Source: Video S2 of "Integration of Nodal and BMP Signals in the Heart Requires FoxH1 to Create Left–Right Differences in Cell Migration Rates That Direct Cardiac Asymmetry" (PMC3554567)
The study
The authors film heart precursor cells in living zebrafish embryos during the period when the disc-shaped cardiac cone is converted into the linear heart tube. They alter Nodal and Bmp signalling and track cells to test what each pathway does in left–right heart asymmetry.

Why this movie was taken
The embryo was injected with a no tail (ntl) morpholino. Such embryos express the Nodal ligand southpaw on both sides of the lateral plate mesoderm instead of only the left, so the movie is compared with uninjected wild type. Green is eGFP from the myl7 promoter (printed "myl17" in the caption), marking myocardial cells. Single panel, dorsal view, with Anterior, Posterior, Left and Right printed on the first frame. Confocal stacks were merged to one plane per time point for analysis. The embryo was anaesthetised, in agarose, at 29 °C. Filming starts at 19–20 hours post-fertilization; movies lasted about 4.5 h on average. Frame interval and scale are not given.

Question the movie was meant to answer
How do myocardial cells on the left and right move, in speed and direction, when both sides are exposed to Nodal, and how does the overall shape and position of the heart tissue change?

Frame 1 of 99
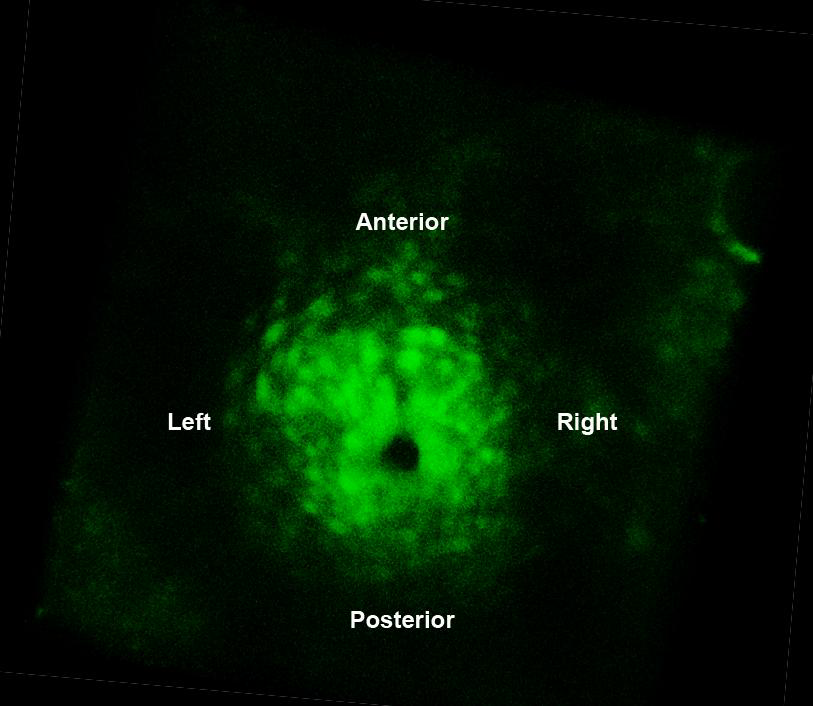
The myocardium has just assembled into the cardiac cone, a disc of myl7:eGFP-expressing cells around a central opening, the future lumen. In zebrafish generally, two heart fields from the anterior lateral plate mesoderm migrate to the midline and fuse, first posteriorly and then anteriorly, around endocardial precursors, which are unlabelled here. Here the ring is closed behind the opening, while a narrow dim seam runs forward from it between the left and right halves, probably where anterior fusion is most recent.

Cells near the opening carry the strongest reporter signal. In normal cones these are mostly ventricular precursors, with atrial precursors around the rim. The fainter, scattered cells at the anterior and outer edges have probably switched on myl7 more recently, although depth could also dim them.

In wild type, Southpaw on the left makes left cardiac cells migrate faster than right ones, so the sheet rotates, tilts and extends anteriorly and leftward as a tube. The ntl morpholino exposes both sides to Nodal, testing whether speed depends on Nodal itself and direction on its left–right difference. For now the cone is roughly symmetric, with its opening near the midline and slightly more tissue anterior-left; no tube has extended. One frame cannot show speed.

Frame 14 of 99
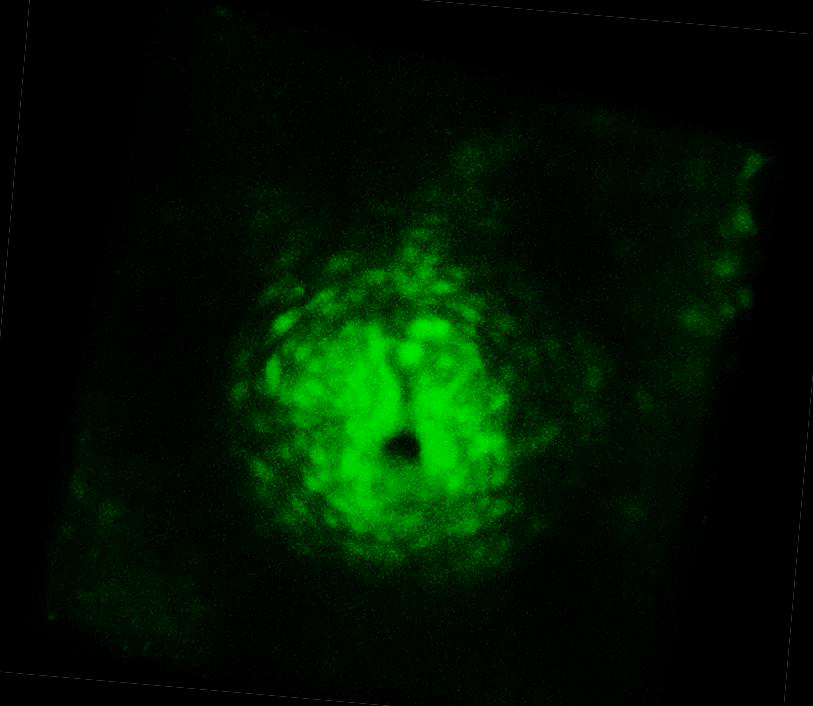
The cone is still recruiting and differentiating cells while its sheet shifts gently forward, with no strong left or right swing. More myl7:eGFP cells are visible around the left, posterior and anterior rim, probably as later-differentiating, largely atrial precursors accumulate reporter, though some could have moved into the imaged depth.

Bright cells on the outer left rim move anteriorly and slightly toward the midline, while right-hand cells beside the seam and the lumen itself advance less. This hints at faster left-rim movement, but the shifts are small and whole-embryo drift could contribute, so they do not yet establish a left–right speed difference under bilateral Nodal.

The midline seam has become sharper rather than closing, which weakens my suggestion that it simply marks recent fusion; it may be a groove or an extension of the lumen between the halves. The lumen has lost its round outline, its posterior edge now blurred by dim tissue, perhaps because the sheet is starting to fold or tilt. No tube has emerged.

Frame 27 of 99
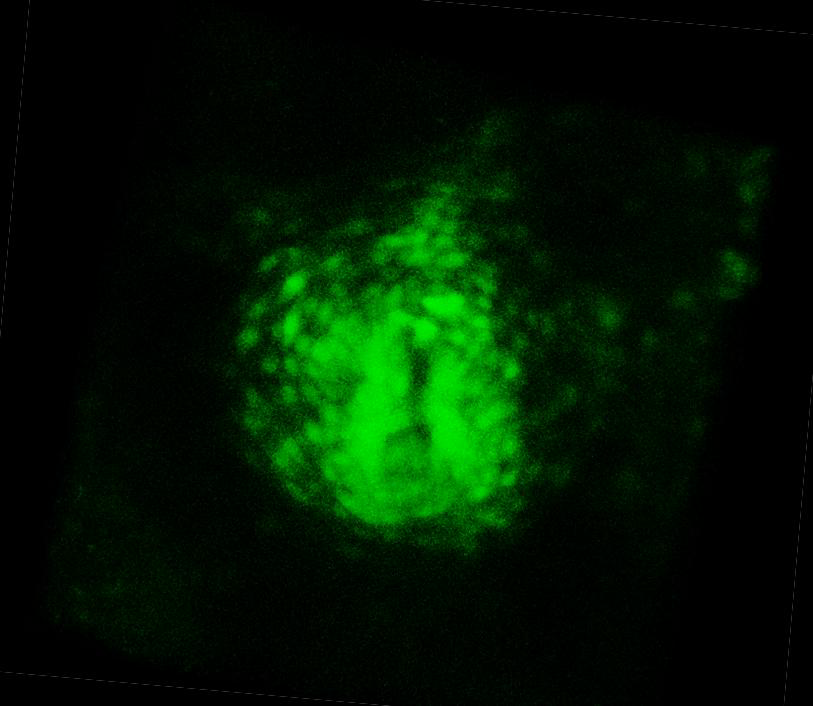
The cone is now tilting or folding along the anterior–posterior axis rather than swinging left or right. A rounded shelf of dimmer myocardium advances from the posterior edge across the lumen, reducing the opening to an anterior crescent and then nearly hiding it. This strengthens the earlier idea of folding. In wild type, posterior-right myocardium involutes as the disc becomes a tube, but here the shelf looks fairly central. The merged stack cannot show its depth, so the lumen is probably roofed or underlain by tissue rather than closed.

The midline seam stays open and widens somewhat between two dense, parallel walls, favouring a groove or lumen extension over a fusion line.

Almost all tracked cells move anteriorly, and the posterior margin follows. The left side now clearly leads: its rim cells advance about one and a half times as far as right-side cells, and further still than the bright pair at the seam's front. That lead resembles the left–right ratio in an uninjected embryo filmed the same way and turns the sheet clockwise by about 2°, although the seam itself barely turns and both sides shift slightly rightward rather than leftward. The two sides therefore do not yet behave alike under bilateral Nodal, though a small turn of the embryo could contribute.

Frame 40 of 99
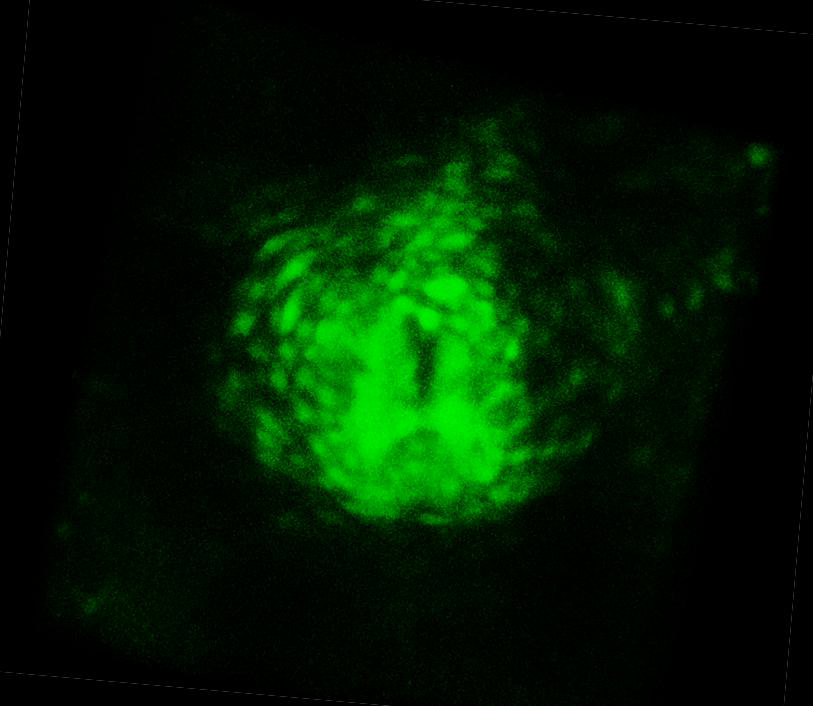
The cone continues to narrow its central opening while left and right myocardium advance together. The dense walls flanking the midline converge just ahead of the posterior shelf, until myl7:eGFP-expressing tissue bridges the gap and leaves an isolated anterior slit. The merged stack cannot distinguish joining from overlap at different depths, but continued inward folding would explain both the bridge and the shelf.

Left-rim cells, the bright pair at the seam's anterior end and right-rim cells now all move forward by similar amounts, so the left-rim lead noted earlier has faded. That is what matched Nodal input on both sides would predict, though shared drift may contribute. The slit leans only slightly, so the cone still shows no clear rotation.

Left-rim cells elongate obliquely toward the anterior midline, and streaks of cells fan outward from the posterior-right edge, while posterior-left cells move forward and outward. The rim is probably being stretched as it remodels into a broad tube base.

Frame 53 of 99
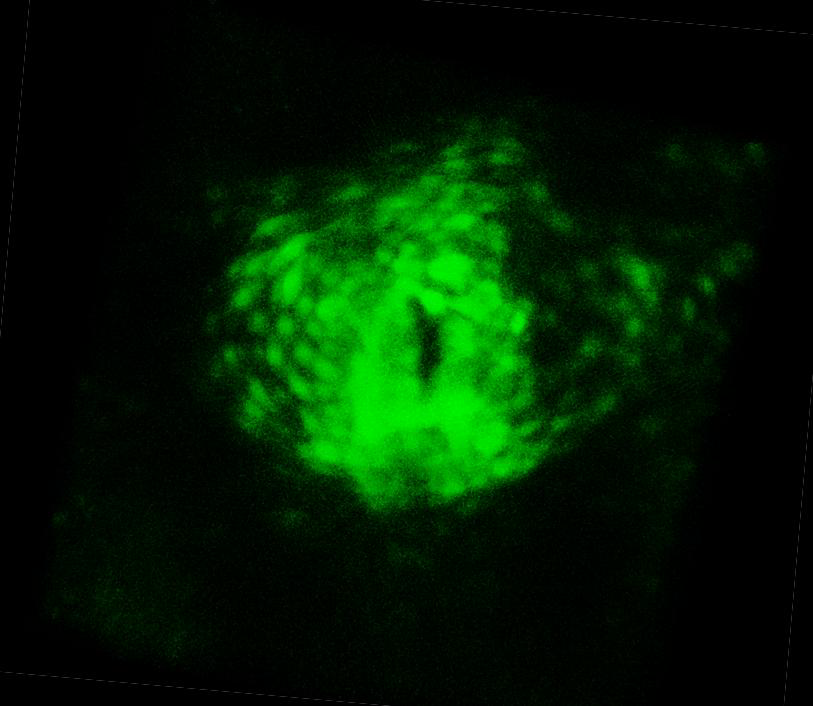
The two sides of the cone still advance together, while its outer base spreads and its dense core stays near the midline. Left-rim cells and a bright right-rim cell move anteriorly by similar amounts; the pair at the slit's front lags slightly. This supports the earlier balance and fits bilateral Nodal driving both sides, although some drift may be shared.

The myocardium splays at its edges: posterior-left cells move forward and outward, and right-hand cells, some brighter now, move outward too, leaving a sparse zone beside the core. The front-most tissue barely advances, so cells behind it crowd forward. Probably the rim is becoming a broad, mainly atrial base while the core narrows, but the merged stack hides any rise toward or away from the viewer.

Folding at the back continues. The front edge of the posterior shelf holds still, yet the cells within the shelf keep streaming forward about as far as the flank cells and are lost from view at that edge. A stationary edge with tissue flowing into it is what rolling-under (involution) would look like, though cells could instead slide over or under the dense core. The posterior margin moves forward with them, mainly on the right, leaving a shallow midline notch. The slit persists almost unrotated, and no leftward tube has emerged.

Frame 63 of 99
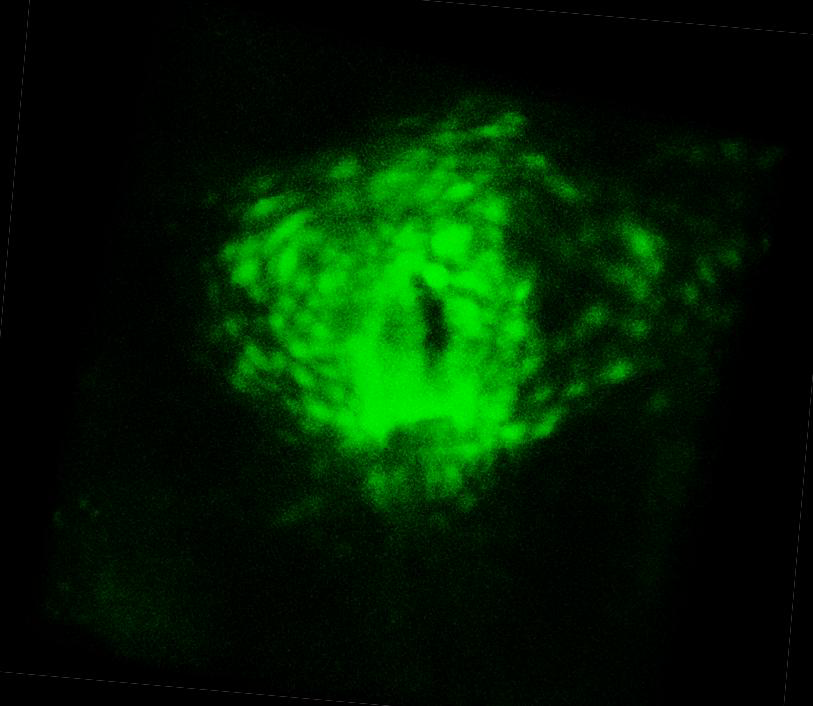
The cone's front and both flanks keep moving forward together, with still no sign that one side outpaces the other. Left-rim cells, the bright pair at the slit's front, the bright right-edge cell and the outer right group advance by roughly similar amounts. The pair no longer lags, and the front-most cells now move too. Shared drift may contribute, but it cannot be the whole story, because the core's posterior edge advances no more than about a third as far as the pair, and the faint tissue behind it stays roughly in place. The core is therefore lengthening along the anterior–posterior axis, by about a sixth between pair and rear edge: the start of tube extension, and it is central.

At the back, the remaining posterior rim cells stream forward to the core's edge, clearing away from the fainter tissue and leaving the edge as a sharp central arch. The tissue behind is probably a deeper, folded-under layer being uncovered, or late myl7-expressing cells at the arterial end, since in wild type atrial cells are carried anterior and left of ventricular ones (PMC12539208). The merged stack cannot distinguish these.

Posterior-right cells move forward and outward, as would be expected of a broadening base. The slit tilts slightly more, its front toward the left, too little to indicate whole-cone rotation. No leftward tube is visible, consistent with bilateral Nodal equalizing the two sides.

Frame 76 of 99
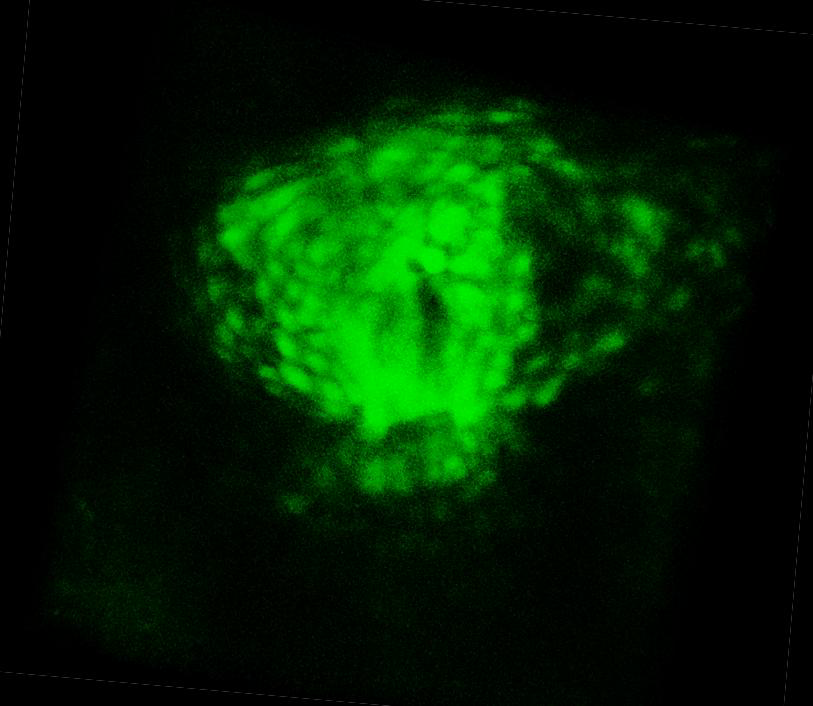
The cone is still moving forward on both sides, but its flanks now lead its centre. Left-rim cells, the outer right flank and the posterior-right cells advance by similar amounts, the pair at the slit's front moves little more than half as far, and the core's posterior edge hardly moves. The core thus goes on lengthening between a fixed rear and an advancing front. Such a bilateral lead, with only a slight clockwise turn and no leftward tube, again fits matched Nodal input. Because the midline lags, shared drift alone cannot explain it.

The left flank also spreads outward, where a loose string of cells separates from the denser inner wall, like a smaller version of the sparse zone on the right. Far-right cells no longer spread clearly. The base probably continues to remodel around a compact core.

The slit becomes narrower and hazier, and tissue nearly cuts off its front tip, by joining or by overlap in depth.

The faint posterior tissue creeps forward slightly with the core's edge. Its separate cells are easier to make out as the overlying rim cells clear away, but the tissue does not brighten overall. That favours a layer being uncovered over late myl7 activation.

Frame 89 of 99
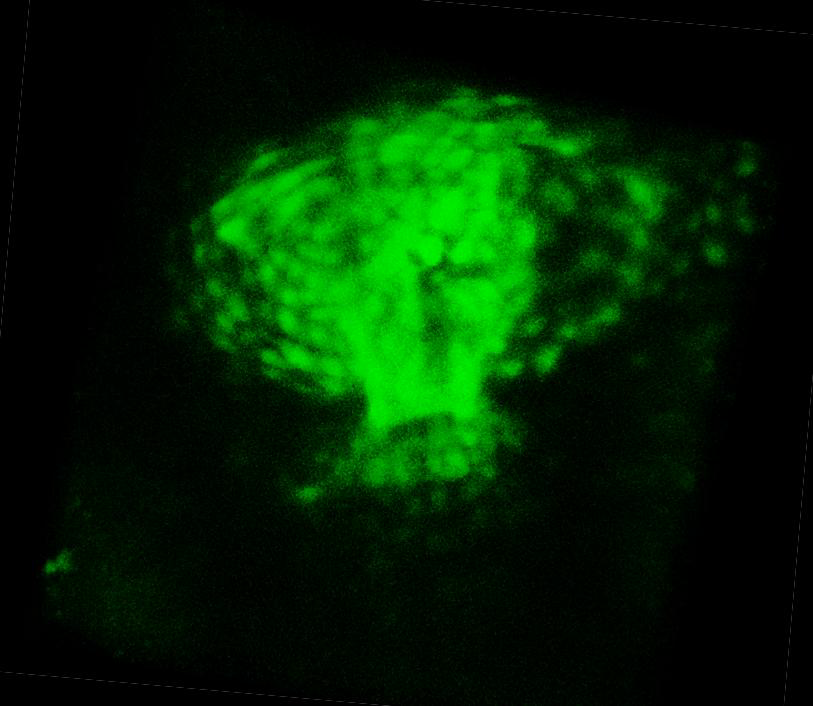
The myocardium is separating into a compact midline column and two broad flanks. Posterior flank cells on both sides slide forward while the core's posterior edge stays nearly still, exposing a parallel-sided neck. The pair at the slit's front also moves forward a little, so the column lengthens as well as being uncovered. This is the most tube-like form so far and it lies centrally, consistent with bilateral Nodal removing the leftward bias.

The right flank now advances clearly further than the left, by about half again compared with the bright left-rim cells. These left-rim cells no longer spread outward but drift slightly toward the midline, while more faint cells become visible at the outermost left edge. The difference runs opposite to the wild-type left lead, and could include slight embryo rotation.

The slit becomes narrower and shallower in contrast, with a side cleft cutting into the right wall behind the bright pair. The walls are probably still folding together, though overlap in depth could look the same.

The tissue behind the core keeps the same brightness and hardly moves, so it gives no sign of a wave of late differentiation. It lies at the end opposite the broad flanks, so it is most likely at the arterial end, because wild-type atrial cells are carried anterior and left of the ventricular ones (PMC12539208).

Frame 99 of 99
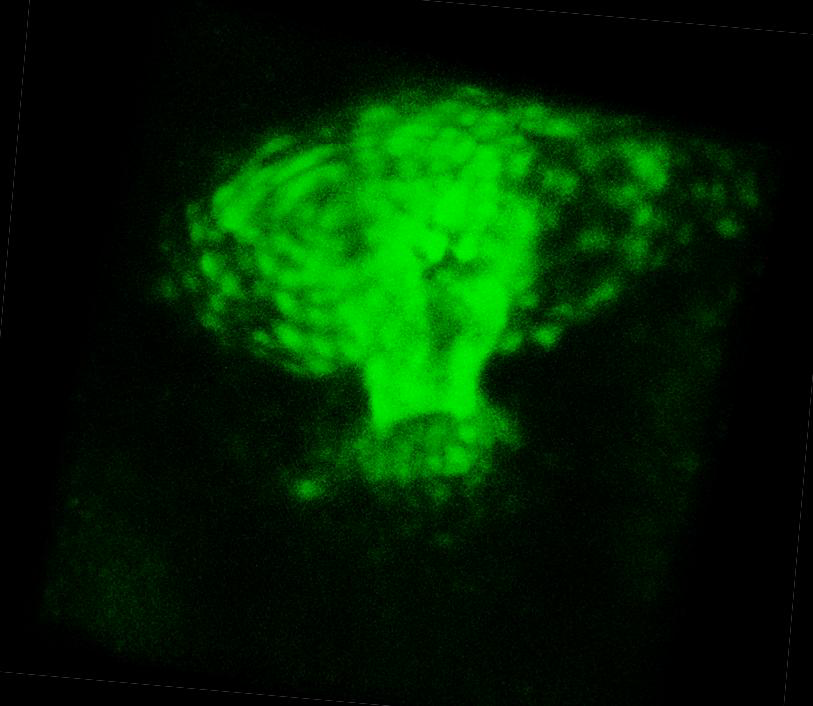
The heart ends the movie as a midline structure: a compact column of myocardium with a broad flank on each side, and no tube extending leftward. The neck lengthens because posterior flank cells on both sides slide forward while the core's posterior edge and the bright pair stay almost still. In this last stretch the column is therefore being exposed by the flanks remodelling around it rather than by its own advance, although since frame 40 the distance from the pair to the core's rear edge has grown by more than half.

Right-flank cells again move further forward than the bright left-rim cells, although posterior-left cells nearly keep pace. The core's axis does not turn with them, which weakens my suggestion of embryo rotation. On the left, posterior and outermost cells move or appear further out while the bright rim cells bend toward the midline, so the symmetry is approximate.

The side cleft in the right wall shortens, through continued folding or overlap in depth, and the slit persists as a dim groove.

Overall, both sides migrate mainly anteriorly without the steady clockwise rotation seen in the uninjected embryo. This fits Nodal promoting movement on each side and its left–right difference setting direction, but testing speed requires tracks of known scale and timing from several embryos.

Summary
Cardiac precursors form a cone around a lumen and remodel it into a tube. In wild type, left-sided Nodal biases this movement; here both sides receive Nodal. The frame interval is unknown, so times are frame numbers in a movie starting at 19–20 hpf.

At frame 1 the myl7:eGFP myocardium forms a roughly symmetric disc around a round opening. By frame 27 a posterior shelf covers much of the lumen, probably by folding, leaving a midline groove between dense walls. Around frames 33–40 tissue bridges the groove behind a persistent slit, and the edges spread outward. From frame 40 to about 60, posterior cells keep streaming forward into a nearly stationary edge where they are lost from view, as expected of tissue rolling under. By frame 63 they have cleared, uncovering fainter tissue behind a sharp arch. The core lengthens between this fixed rear and its advancing front, by more than half between frames 40 and 99. By frame 76 both flanks advance faster than the midline, and from then to frame 99 they slide forward past the core edge, exposing a central neck. More reporter-positive cells become visible at the outer edges throughout, probably partly by continuing differentiation. The heart ends as a midline column with broad flanks.

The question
The movie answers direction and balance, and speed only in part. Left and right myocardial cells both move mainly anteriorly: tracked outer cells on the two sides advance almost equally over frames 40–76, and by frame 99 the left and right cells tracked from frame 27 have advanced within about 10% of each other. The balance is not constant. The left side leads by about half in frames 14–27, and the right flank leads by about half in frames 76–89 and less by frame 99. These leads largely cancel, and the sheet turns only about 3° clockwise in total. In the uninjected embryo filmed the same way, left cells stay faster in every interval and the sheet turns clockwise by about 24° while moving leftward. The tissue here changes from a disc to a broad-based midline column without a leftward tube (frames 1, 53 and 99).

This fits bilateral Nodal equalizing speed over time and removing directional bias. Per frame, both sides move at least as fast as wild-type left cells, but without the frame interval and scale of either movie this cannot be turned into a speed. Other work agrees that bilateral-Nodal ntl mutants have symmetric migration and midline tubes. It reports raised speeds on both sides in ntl morphants but no increase over wild type in ntl mutants (PMC12539208).

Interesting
1. Left-flank cells become elongated in concentric arcs, while right-flank cells stay rounder and sparser beside a gap (frames 76–99). Some asymmetry may persist despite bilateral Nodal, or depth and mounting may differ between sides. Low confidence. Test: 3D membrane imaging in several morphants, with southpaw expression checked, and in embryos lacking Nodal on both sides.

2. The rear edge of the core hardly moves from frame 40 on, while posterior cells flow into it, the core's front advances and the flanks slide past. The arterial end may be anchored, with the tube drawn out from it, and folding may therefore proceed without left–right bias. High confidence for the relative movement, low for the mechanism. Test: 3D tracking against a fixed landmark, and laser cuts between flank and core. Notochord loss in ntl morphants could also affect shape.

3. The fainter tissue behind the core appears as rim cells clear (frames 53–63) and then neither brightens nor moves much (frames 63–99). It is more likely a deeper layer being uncovered, probably at the arterial end, than a wave of late differentiation. Moderate confidence for uncovering, low for identity. Test: photoconversion tracing, chamber markers such as amhc and vmhc, and unmerged stacks.

